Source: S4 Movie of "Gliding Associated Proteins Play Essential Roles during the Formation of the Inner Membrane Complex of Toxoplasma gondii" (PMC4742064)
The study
The authors use rapamycin-induced DiCre recombination to delete gap40 or gap50, two genes for glideosome proteins of the inner membrane complex (IMC, beneath the parasite plasma membrane), and examine parasites growing inside human foreskin fibroblasts.

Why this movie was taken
It is a live view of gap40 KOi parasites with transmission images (grey), included to make the parasite plasma membrane and parasitophorous vacuole visible. YFP (green) switches on when gap40 is excised. The companion movie used transiently expressed IMC1-tomato (red) to mark the IMC; red is not evident in the first frame here, so its display is unsure. Widefield imaging began 4 h after rapamycin was added, one image every 7 min. The printed clock, in minutes, reads 1 to 155. From the frame count and the lack of green in the last frame, the sequence probably plays twice, the second time in transmission only; the caption does not say so. Scale bar 5 µm.

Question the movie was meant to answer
How do the YFP signal, the parasite outlines and the surrounding vacuole look over time after gap40 excision?

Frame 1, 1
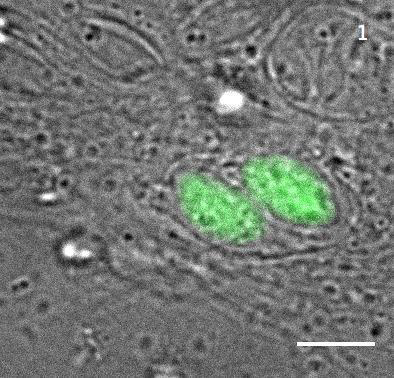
Two *Toxoplasma* tachyzoites lie side by side in a human fibroblast, apparently sharing one parasitophorous vacuole, the membrane-bound compartment in which the parasite feeds and divides. They are probably sisters from one earlier division. Beneath each plasma membrane lies the IMC, flattened sacs supported by a protein meshwork and microtubules. GAP40 spans the IMC membrane and associates with the gliding motor, although other work suggests it is not needed to anchor it (PMC10269477). The IMC also builds new cells: in endodyogeny, two daughters assemble on fresh scaffolds inside the mother, then emerge and take over her plasma membrane. Newly made GAP40 enters only daughter scaffolds (PMC4134349), so deletion should strike division first.

Both parasites have already excised gap40, since YFP fills each cell body, but GAP40 made earlier remains in the mother's IMC. Consistent with that, both cells are smooth, separate ovals about 7 µm long with tapered ends. A curved boundary, probably the vacuole membrane, leaves a narrow space around them. IMC1 is not shown here, but the companion movie of this same pair shows a faint IMC1 shell plus bright compact bodies inside each cell. These are probably daughter scaffolds already begun and failing, though aggregates of the expressed IMC1 are possible.

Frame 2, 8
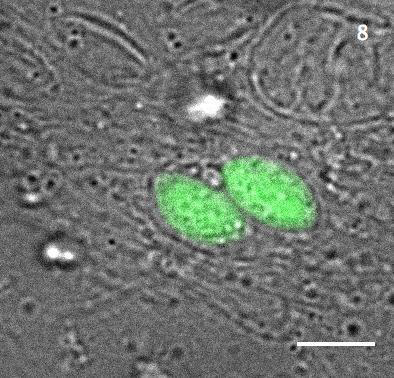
Over these seven minutes, both parasites keep their form without GAP40 being replaced. They remain two smooth ovals, and neither has rounded up, split or collapsed. Their slight apparent broadening is too small to separate growth from a focus change. The simplest reading is that the mother IMC and its microtubules, built before excision, still hold the shape. Inherited GAP40 may contribute, but the movie does not measure it.

The pair moved about 1 µm together with nearby host structures, so this is drift rather than gliding. YFP looks somewhat stronger and more even in both cells, consistent with continued reporter synthesis, though better focus would do the same. Refractile granules now stand out near one end of one parasite, perhaps dense organelles or storage granules. A small rounded body persists in the notch between the cells; it could be a residual body from their last division or a host vesicle. Daughter outlines are still not visible.

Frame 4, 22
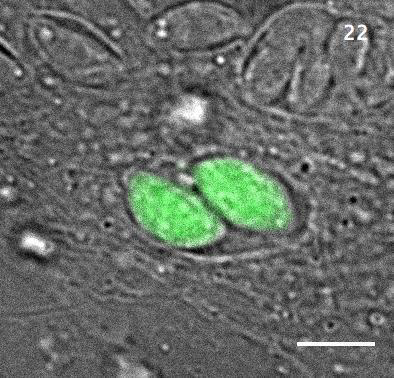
The two gap40-deleted parasites still have an intact, polarised cell form, and the vacuole around them is now easier to recognise. A curved boundary encloses both, strengthening the case that they are sisters sharing one compartment, and leaves clear space beyond their ends on one side. It sharpened along with neighbouring structures as focus shifted, so it does not show that the vacuole suddenly swelled.

Each parasite keeps its length and tapered ends, with a distinct cleft between the pair, so the existing IMC and microtubules are probably still bearing the load. A faint speck of YFP has appeared beside one parasite at the notch, where none was detectable at clock 15. It is separate from the refractile body already there, and could be the start of a small protrusion or a piece entering focus. YFP fills both bodies without resolving daughters, and the whole pair again drifts with its surroundings.

Nearby, a large rounded compartment holds elongated, parasite-like outlines without YFP. These are probably parasites that kept gap40, since DiCre rarely excises in every cell, although recent excision before detectable YFP is not excluded.

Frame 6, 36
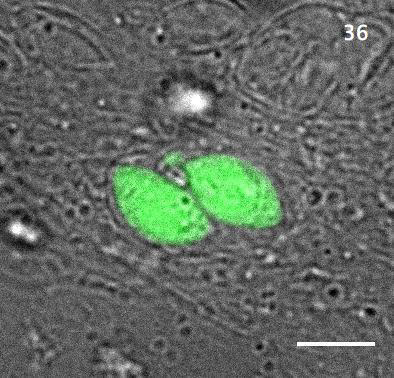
Both gap40-deleted parasites keep accumulating YFP, which is brighter in both cells than at clock 22. Reporter synthesis after excision probably accounts for much of this, although focus has also shifted. Their main outlines stay smooth and tapered but look fuller, so the existing IMC is probably still holding most of the cell.

The first departure from that outline is in the notch. The YFP speck seen there at 22 became a rounded body about 1 µm across by 29 and larger by 36, abutting one parasite. It lies beside the older refractile body, which still lacks clear YFP, so these are two structures. Because YFP is made only by excised parasites, the new piece is probably parasite cytoplasm. Its growth within 14 minutes fits a small lobe pushed out where the IMC gives little support. The refractile body may be the residual body that commonly joins sisters at their basal ends, and cytoplasm entering part of it, or a piece coming into focus, remains possible.

The vacuole boundary has faded along with neighbouring structures, so its loss from view does not mean rupture. Daughters are still not distinguishable here.

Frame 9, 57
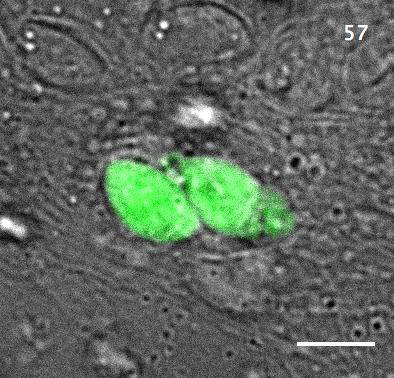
One gap40-deleted parasite is now losing its clean outline: it has formed a YFP-containing lobe at the end away from the notch. A faint bud about 1 µm across lay just beyond that end at clock 43. It became a distinct oval by 50 and a broad, uneven lobe reaching roughly 2 µm past the main body by 57, while the tapered tip became blunt and grainy. YFP shows that the lobe contains parasite cytoplasm. The companion movie of the same cell shows that IMC1 stops short of it: at 57 the lobe has less than a fifth of the body's IMC1 signal but more than half its YFP. Cytoplasm is therefore probably pushing the plasma membrane out beyond the IMC. A daughter emerging is unlikely, since it should carry an IMC1 shell. The gap seen at 50 had filled by 57, so detachment is not shown.

The IMC1 bodies inside this cell lie in one rod almost 3 µm long rather than two cup-shaped buds, which supports failing scaffold assembly.

Its sister's main body stays smooth, perhaps because it is at a different division stage or retains more GAP40. The new lobe resembles the YFP-bearing piece in the notch, so both may be outpushings of cytoplasm.

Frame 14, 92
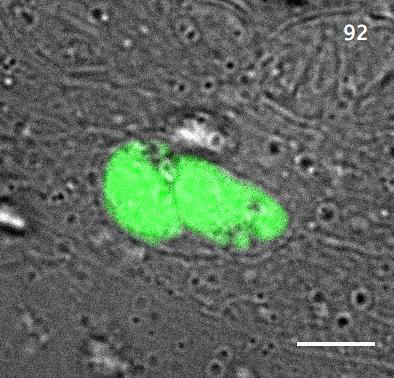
Both gap40-deleted parasites are now losing their shape, so the failure is no longer confined to one cell. In the first, the protrusion split into several YFP-filled lobes by clock 64. By 85 these had largely joined the body in one taper, although a YFP-poor cleft and small blebs still mark its end at 92. This continuity argues against a detached fragment. In the companion movie of the same cell, IMC1 still ends where the original body did, leaving the tapered end YFP-rich and IMC1-poor. Cytoplasm has thus probably filled plasma membrane that the IMC no longer lines.

The sister gained a YFP-containing fringe at its notch-side end by 64. That end became blunt, then rounded by 92, and YFP material also spread into the notch, leaving its source unclear. Her two IMC1 bodies stay compact and rounded, without growing into daughters. The staggered onset fits differences in division stage or remaining GAP40. Nearby outlines without YFP, probably unexcised parasites, remain elongated, which suggests a defect specific to excised cells, although light damage to YFP-expressing cells is not excluded.

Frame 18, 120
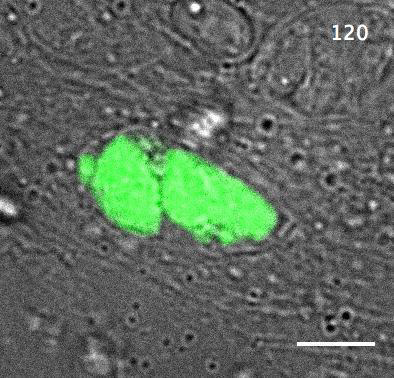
The sister has now also pushed out a distinct protrusion, on the flank facing away from its partner. Nothing was there at clock 106. A rounded, YFP-filled body about 1 µm across abutted that flank at 113, and at 120 it was still there and somewhat longer. Its appearance within seven minutes fits cytoplasm pushing out plasma membrane at a weak spot in the IMC. In the companion movie of the same cell, IMC1 does not outline the bulge, so it is not a daughter emerging with its own scaffold. YFP dips only slightly between bulge and cell, which favours a connection, though blur could bridge a narrow gap to a fragment.

The sister's main body narrowed and became angular, with a pointed notch-side end, so the rounding I stressed at clock 92 was not a steady trend. In the first parasite, the cleft setting off the end lobe at 106 has narrowed, leaving nearly one blunt body with small blebs along one side. The lobes therefore remodel rather than mature into daughters. Both cells retain YFP and stay separate, arguing against gross lysis, and parts of the vacuole boundary remain visible around them.

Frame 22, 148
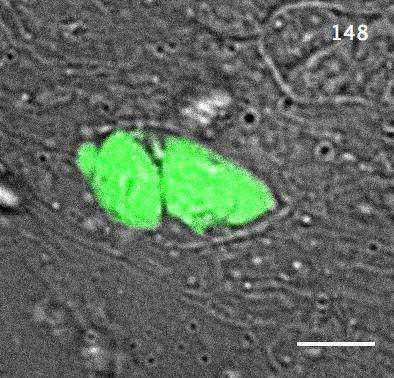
Loss of shape in the gap40-deleted parasites has slowed into persistent surface deformities rather than progressing to fragmentation. The sister keeps its YFP-filled flank protrusion at the same site throughout, and the lobe rounds up slightly as both drift together. That makes a passing fragment unlikely, although a stuck fragment is still possible. The companion movie shows IMC1 around the sister's main body but not around this lobe, as expected if cytoplasm fills plasma membrane beside a local IMC gap while the rest of the scaffold still supports the cell.

In the first parasite, the side blebs have largely merged by 127 into one angular projection that then persists. Its YFP-filled area, which had grown by nearly half since the first bud, is now steady at about 30 µm². Its far end alternates between blunt and pointed and remains poor in IMC1, so the sharper tip at 148 is not recovery of polarity.

YFP-bearing material has thinned in the notch, perhaps by moving or leaving focus. The vacuole boundary now curves clearly around much of the pair, arguing against gross vacuole rupture. Compact IMC1 bodies persist in both cells, but no daughter outlines have formed.

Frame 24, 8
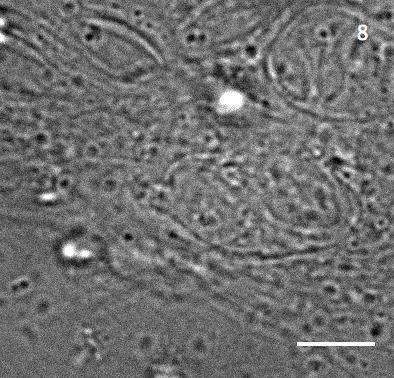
The apparent return to two rounded parasites is not recovery after gap40 loss. The sequence has restarted, now without YFP or IMC1 displayed, so missing signal does not mean the reporter switched off. An empty first frame makes the replay's label run 7 minutes ahead: the image marked 8 is the same moment shown with YFP at clock 1. Compared with the lobed cells at the end of the first pass, it supports the reading that the deformities developed later, while the pre-existing IMC and microtubules still held the cells' shape at the start.

Without YFP, both parasites are only faintly outlined, with granules inside that may be organelles or storage bodies. A rounded, refractile body already sits in the notch, before any YFP-bearing piece is detectable there. Small granules also lie outside the sister's far flank, where the protrusion later forms, but they could be host vesicles.

A curved boundary, probably the vacuole membrane, already runs beside both cells with a narrow space in between. That further weakens any idea of sudden vacuole swelling by the first pass's clock 22. Daughters remain unresolved in this view.

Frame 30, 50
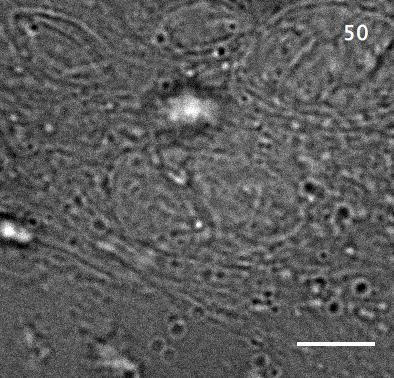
Without YFP, the replay supports an intact main cell surface in both gap40-deleted parasites early on, so the pre-existing IMC and microtubules are probably still bearing the load. Their edges are sharpest at label 29, which is clock 22 of the YFP pass: both are smooth, plump ovals 7-8 µm long, pressed together along a continuous cleft. The vacuole membrane lies close along their outer flanks and leaves a wedge of space at the ends away from the notch, as expected for sisters in one compartment.

The outlines then fade by label 50, as do those of neighbouring parasites, so focus rather than cell breakdown explains it. That image is the same moment as clock 43, when YFP showed only a faint bud. Granules lie near the tapered end, but no membrane is traceable around it, so transmission neither confirms nor contradicts the bud.

The refractile body in the notch persists and predates the lobes, so it is probably a residual body. The YFP-bearing piece beside it is a separate, later structure that transmission does not clearly resolve. Streaks inside the sister at label 36 are too brief to call daughters.

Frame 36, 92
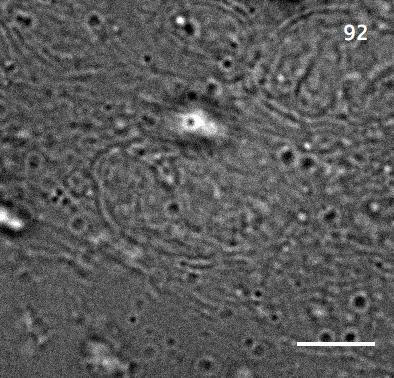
The vacuole still encloses the gap40-deleted pair while their own surfaces become harder to follow. In the sister, the plasma membrane and the nearby vacuole membrane form two parallel curves along the outer flank at label 78 (clock 71 of the YFP pass), and a long boundary still runs there at label 92 (clock 85). This argues against vacuole rupture on that side. Her partner's far flank is only patchy. YFP shows lobes there in these same images, so the surface is irregular, but transmission does not resolve their membrane.

The cleft between the cells is distinct at label 71 but untraceable by 92. At label 64, a pale rounded area appears beyond their notch-opposite ends. It is larger than the lobes seen by YFP at that moment and visible only once, so it does not confirm them.

A short streak inside the partner recurs from label 64 to 92. In the companion movie of the same cell it lies on the rod of IMC1 at the matching times, so it is probably condensed scaffold material rather than an ordinary organelle. No paired buds form from it. In the neighbouring vacuole, probably unexcised parasites keep elongated outlines.

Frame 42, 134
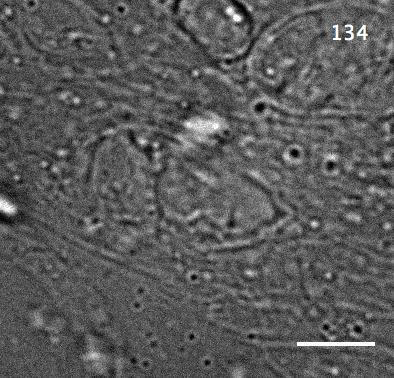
The transmission view now gives its own support for misshapen cell surfaces in the gap40-deleted pair. By label 134, which is clock 127 of the YFP pass, the sister tapers to a point beside the notch. Its partner is angular: one end forms a corner that was a smooth curve at label 113 and has stayed sharp since 120. YFP fills this corner in the same image, so it belongs to the cell. In the companion movie, IMC1 ends well short of it, leaving an end shaped by plasma membrane without visible scaffold.

The partner's lower flank shows a scalloped line, then a band of space before a smoother outer curve that is most likely the vacuole membrane. YFP extends slightly beyond the scalloped line, which runs near the lower limit of IMC1. It is therefore probably the edge of the IMC or dense cytoplasm, with plasma membrane lifted outside it, although blur limits this.

The cleft, lost at label 92, is visible again by 113 and is long and continuous at 134, so focus hid it and the cells had not merged. Vacuole boundaries persist around much of the pair. The short internal streaks still form no paired daughter outlines.

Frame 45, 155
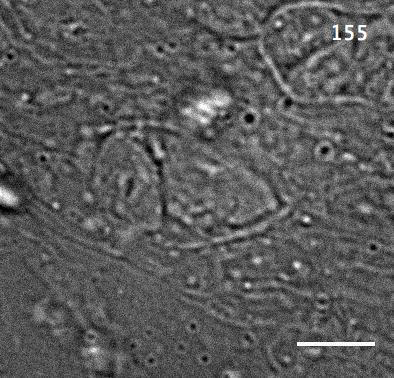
The gap40-deleted pair ends the movie misshapen but still intact inside its vacuole. The last image, labelled 155, is the same moment as clock 148 of the YFP pass, so it adds no later time point. At labels 141 and 148 a pale, rounded body about 1 µm across lies against the sister's flank, exactly where YFP shows cytoplasm in the same images. An outer boundary runs around it, so the lobe is probably plasma membrane bulging within the vacuole beside a local IMC gap. It is harder to trace at 155, but YFP at that same moment shows it still in place, so it has not retracted.

The partner's end looks rounder at 141 inside a still-pointed outer curve, then fills the point by 155, where YFP reaches the tip. This end therefore remains pliable, as expected where IMC1 is scarce. Its lower edge stays uneven beneath the smoother vacuole curve.

The cleft persists, so the cells have not merged. A slit flanked by streaks appears inside the sister from 141 to 155. It lies within about half a micrometre of one of her two compact IMC1 bodies in the companion movie, so it may border failed scaffold material, though an organelle is possible. No daughters form.

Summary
*Toxoplasma* keeps its shape with an IMC and microtubules beneath the plasma membrane, and builds daughters on new IMC scaffolds inside the mother. Newly made GAP40 enters only daughter scaffolds (PMC4134349), so excising gap40 should spare the mother's IMC at first and strike division. Both parasites, probably sisters in one vacuole, carried YFP at clock 1 and kept smooth, tapered main outlines until about 36. A small YFP-filled piece appeared in the notch at 22-29. The first parasite formed a bud at its other end at 43 and a broad lobe by 57, which broke up and largely rejoined the body by 85. The sister's notch-side end changed from 64, and its flank bulged at 113. Both cells were still deformed at 148, with their cleft and vacuole intact. The companion movie of this same pair shows IMC1 around the main bodies but little in the end lobe or flank bulge, so cytoplasm probably filled plasma membrane beyond the IMC. Compact IMC1 bodies sat inside both cells throughout and never became daughters. This fits reports that losing GAP40 collapses the IMC and prevents organised daughters (PMC10269477).

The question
YFP filled both gap40-deleted parasites throughout its display, brightening until about clock 100 and then levelling off near the display limit. Their outlines changed from smooth ovals (1-36) to lobed, angular cells (57-148). The first parasite's YFP area grew from about 21 to 30 µm² between 43 and 113, then held steady. The transmission-only replay shows the same images with a label 7 minutes ahead, so its last frame, marked 155, is clock 148. It shows smooth edges at clock 22, an uneven partner at 127 and the sister's flank lobe at 134-141, but focus hides outlines around 43 and 85. The vacuole boundary stayed around much of the pair, clearest at 127-148, with no sign of rupture. This movie alone does not show the IMC; its separation from the cell edge comes from the companion. With one pair and no matched YFP-positive control, light damage is not excluded as a contributor.

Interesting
First, the cells deformed out of step, at 43-57 in one and around 64 in the sister, with her flank bulge only at 113. They may have inherited different amounts of GAP40 or differed in division stage. The delay is fairly certain, its cause is not. Tracking tagged GAP40 with a daughter-bud marker in many pairs would test this.

Second, the earliest candidate protrusion is in the notch, not at the far end. A YFP-filled piece appeared at 22 and grew to over 1 µm by 36, beside an older refractile body that lacked clear YFP. It may be a bleb at a weak point in the IMC, or cytoplasm entering a residual body through a bridge. Confidence is moderate, since focus could also reveal it. Bleaching the piece alone and watching for recovery would test a connection.

Third, a streak inside the first parasite coincides with the companion's rod of IMC1 at 57-85, and a slit inside the sister lies beside an IMC1 body at 134-148. Each cell's compact bodies persisted for 147 minutes without elongating, whereas normal daughters elongate and emerge about 180-210 minutes after initiation (PMC4134349). They are probably collapsed daughter scaffolds, but aggregates of the transiently expressed IMC1 are possible. Endogenously tagged IMC markers, then electron microscopy of the same cell, would distinguish them.

